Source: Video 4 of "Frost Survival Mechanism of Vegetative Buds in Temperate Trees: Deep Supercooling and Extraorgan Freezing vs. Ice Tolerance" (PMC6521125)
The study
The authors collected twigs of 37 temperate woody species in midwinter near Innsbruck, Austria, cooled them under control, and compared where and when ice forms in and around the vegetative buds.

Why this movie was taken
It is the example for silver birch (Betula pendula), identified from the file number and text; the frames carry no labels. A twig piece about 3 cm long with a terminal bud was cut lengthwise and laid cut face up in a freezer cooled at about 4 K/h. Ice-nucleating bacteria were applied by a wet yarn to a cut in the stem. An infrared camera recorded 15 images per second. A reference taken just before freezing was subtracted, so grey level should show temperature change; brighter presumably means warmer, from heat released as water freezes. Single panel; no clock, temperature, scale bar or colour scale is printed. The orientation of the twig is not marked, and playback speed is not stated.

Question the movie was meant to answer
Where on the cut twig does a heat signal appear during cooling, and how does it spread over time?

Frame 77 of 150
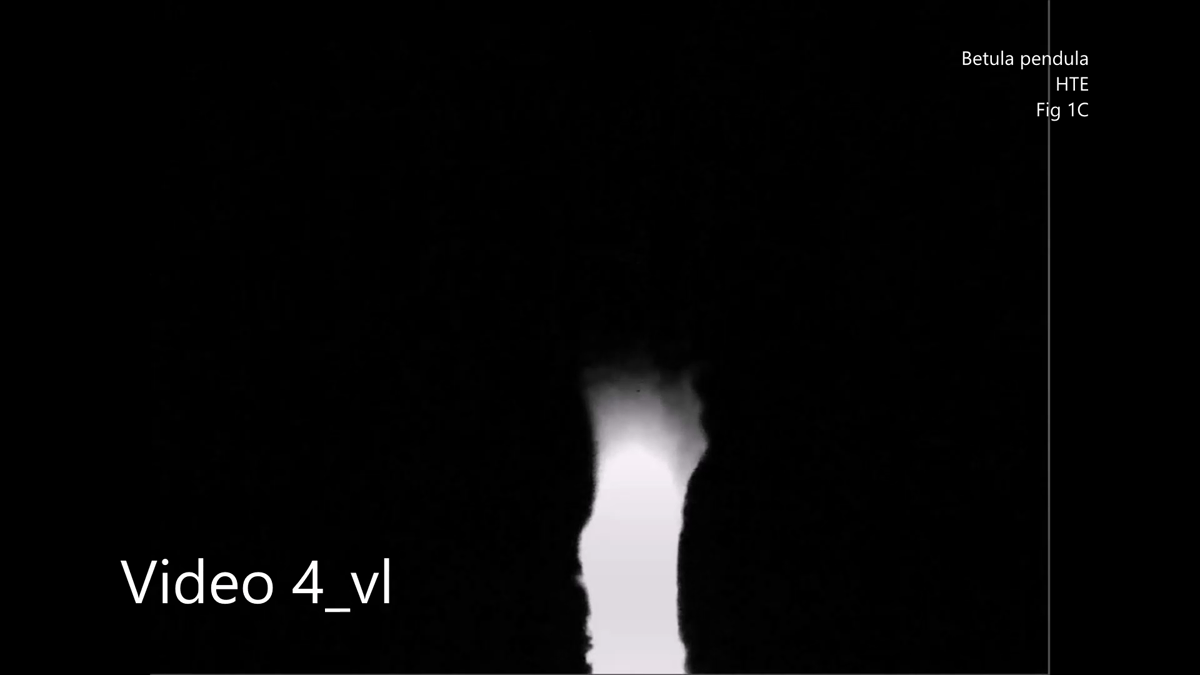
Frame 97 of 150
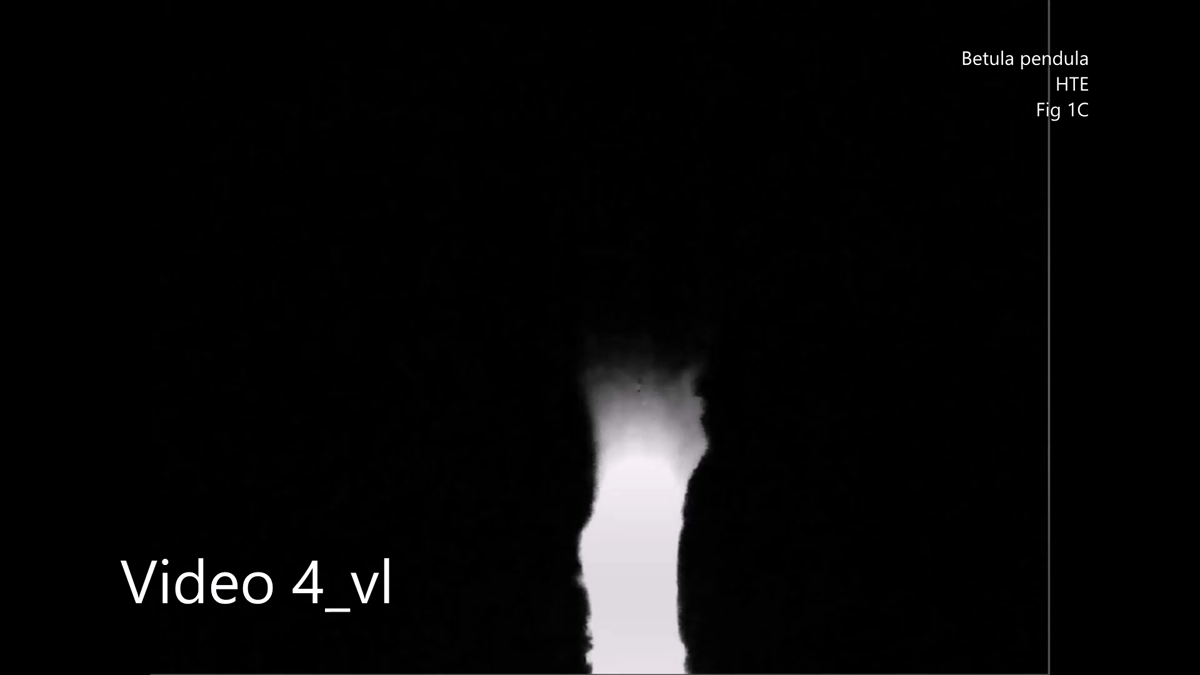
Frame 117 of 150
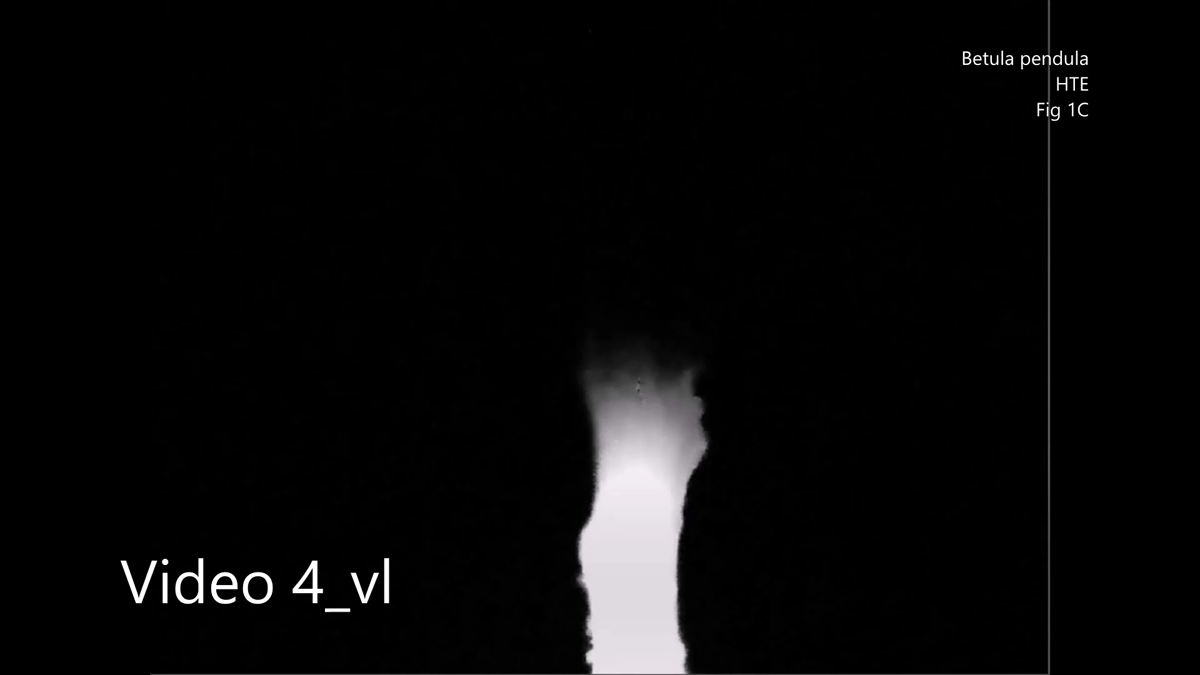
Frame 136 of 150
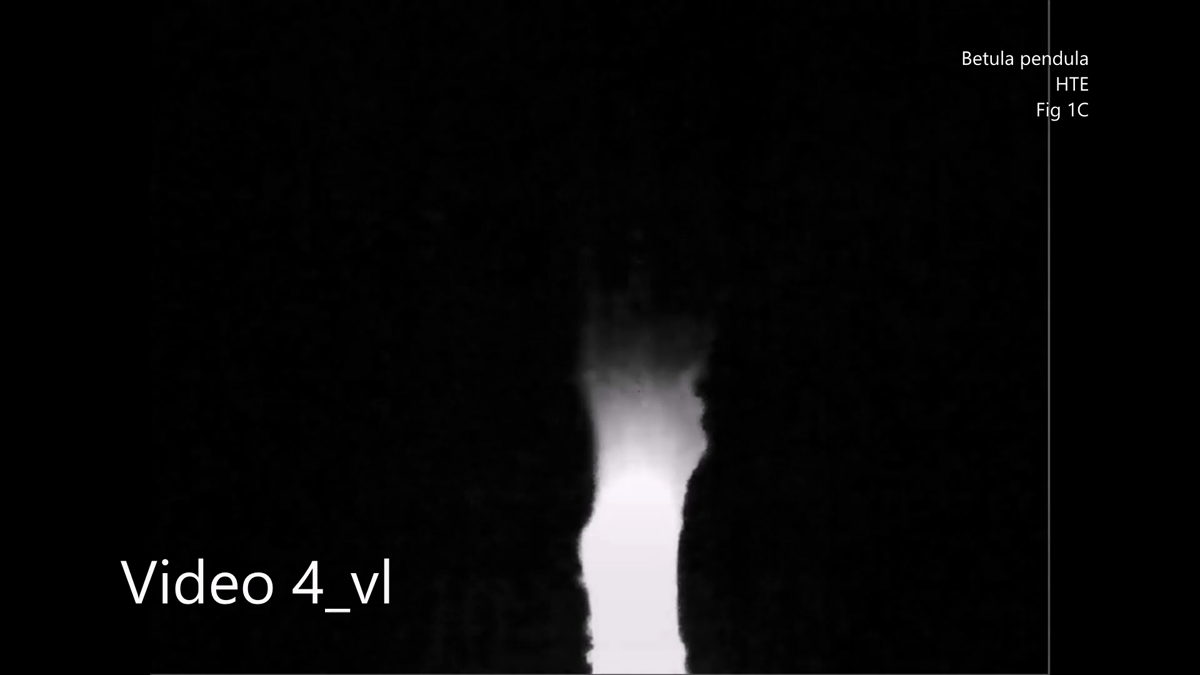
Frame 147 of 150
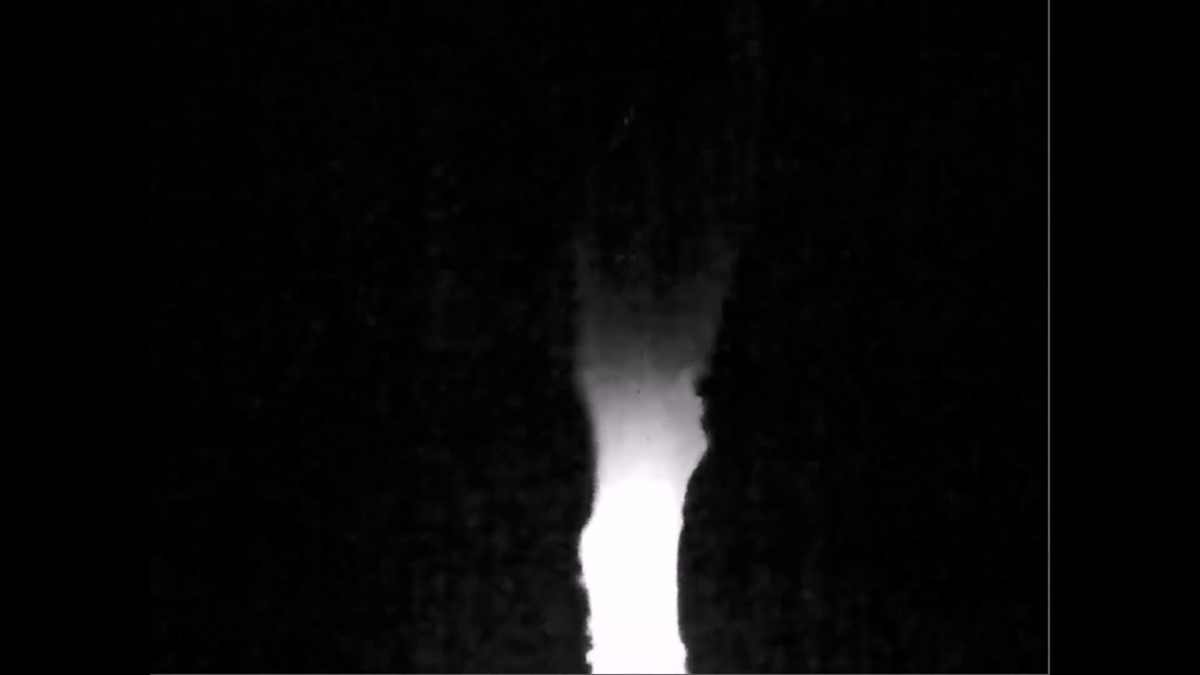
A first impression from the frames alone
A fixed transverse boundary where warmth drops and then levels off. Frames show the softer warmth ending at nearly the same level for a long time (about 51-77). From about 121, weak warmth appears beyond that level as a dim, broad zone, so the gradient is steep on the stem side and shallow on the bud side. The bend keeps its place while the core's tip draws back and the display baseline drifts. It is clear at the margins and gentler on the axis. A smooth uniform conductor should not keep a kink at one place. Inference: this is a material junction, either the bud base with poorly coupled scales or the actual limit of ice with slow freezing on its stem side. The ice limit may therefore lie ahead of the core's tip rather than at it. Other work describes dense tissue below some supercooled buds, but this movie does not show such tissue.

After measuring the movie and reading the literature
Heat stops at the birch bud base
In one birch twig the heat of freezing stalls about where the stem meets the bud and the bud base then warms weakly; the bend in warmth there can be produced by ordinary heat flow seen through a changing display, so it does not reveal a special tissue boundary.

What cannot be tested comes first: there are no raw temperatures, no registered section and no ice image of this twig, so the cause of the pattern is inferred, from one twig and one freezing event.

Ice started in the stem releases heat that climbs the twig and halts before the bud. The first reader saw a fixed level beyond the bright core where warmth drops and then flattens, and took it for a material junction or the true ice limit.

The stall is real: the half-brightness level stays at rows 401-411 in frames 51-117, and the steepest gradient stays at rows 380-400 in all four later exposures tested. Dim warmth over the bud base appears from frame 121. The sharp fixed kink is not confirmed on the axis: its fitted position drifts by about 18 rows towards the bud, and a smooth curve fits better. Fixed features exist at the margins, one beside a notch in the outline.

The display misleads twice. The core is saturated, so its tip is a brightness contour. The jump at frame 121 is nearly a single remapping of grey levels, although the bud base did warm between frame 55 and frames 125-127.

The premise that a uniform conductor cannot keep a bend near one place does not hold: simulated uniform twigs with a fixed ice limit do so. Fitted to seven exposures, uniform conduction was best or nearly so in six. An eightfold conductivity drop was worse in all seven, and four of four controls were recovered. Against this reading, halved conductivity fits almost as well in four exposures and best in one; fitted ice limits wander over 20 rows; the held-core simulation drifts the opposite way; and stem dimming with bud brightening occurs in only two of four intervals. A mild junction therefore stays possible, and so does an ice limit ahead of the bright tip.

In maple the heat also stalls below the bud (one of one comparable movie), and in pine, whose buds admit ice, it does not. The fixed bend was not seen in maple.

The paper already reports that ice stops below the bud and attributes this to a barrier tissue. Figure 1C plots this event, dim zone included, and Figure 4C gives a single early freezing peak for birch. Heather, cranberry, spruce and alder have comparable barriers. What is left is a caution, not new biology: a bright thermal edge need not mark the ice edge.

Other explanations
1. Mild material junction at the bud base (lower conductance, larger section or more surface loss). For: outline widens from 115 px at row 384 to 144 px at row 312-324, with a right notch at row 384; halved conductivity nearly as good in 4 of 7 exposures. Against: worse in the 3 late exposures. About 0.2. 
2. Strong insulating junction. Against: 8-fold drop worse in 7 of 7 exposures, with working controls. About 0.02. 
3. Pure display artefact. For: near single-valued step at 121. Against: stall at every setting, and net bud warming between frames 55 and 125-127. About 0.03 for the whole, about 0.8 for the suddenness at 121. 
4. Slow freezing on the stem side, or faint freezing in scales or bud base. For: small positive bud residual at 121; birch had ice between leaves and scales at -10 C after about 20 h; the whole axis brightens in 59-77. Against: no second source or front in the dim zone; stem side dims in 77-119. About 0.1.

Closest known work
Nearest: PMC6521125 (source, opened): same twig and event; arrest below the bud stated and plotted. Left as new: only the description of the bend and its modest modelling, no new biology. 
PMC5025027 (opened, passages): heather; ice restricted to the main stem by infrared, barrier matched to a 250 um constriction at the pedicel base. Same logic with anatomy; reproductive shoot, other species. 
PMC9115472 (opened, passages): cranberry; ice stops at the bud base in September and January but not May, with histology. 
PMC5725666 (opened, passages): Norway spruce; ice wave stopped below each bud about where differentiated vascular tissue ends. 
PMC6618773 (opened, passages): green alder; internal ice barrier between frozen stem and bud. 
None of the passages read describes a bend in warmth at the barrier.

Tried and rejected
Fixed kink by two-line fit: drifts and fits worse than a smooth curve. Core shading as temperature: it is caption shading over saturated pixels. Dim zone at 121 as a sudden event: mostly display remap. Strong conductivity junction: rejected by fit with controls; mild junction could not be rejected. Video-block rows as cause: no outlying second-difference rows. Matching the photograph to the thermal outline: bulges did not align at one scale, so no tissue is assigned. Literature separating ice fronts from conducted heat: no direct match in two searches.

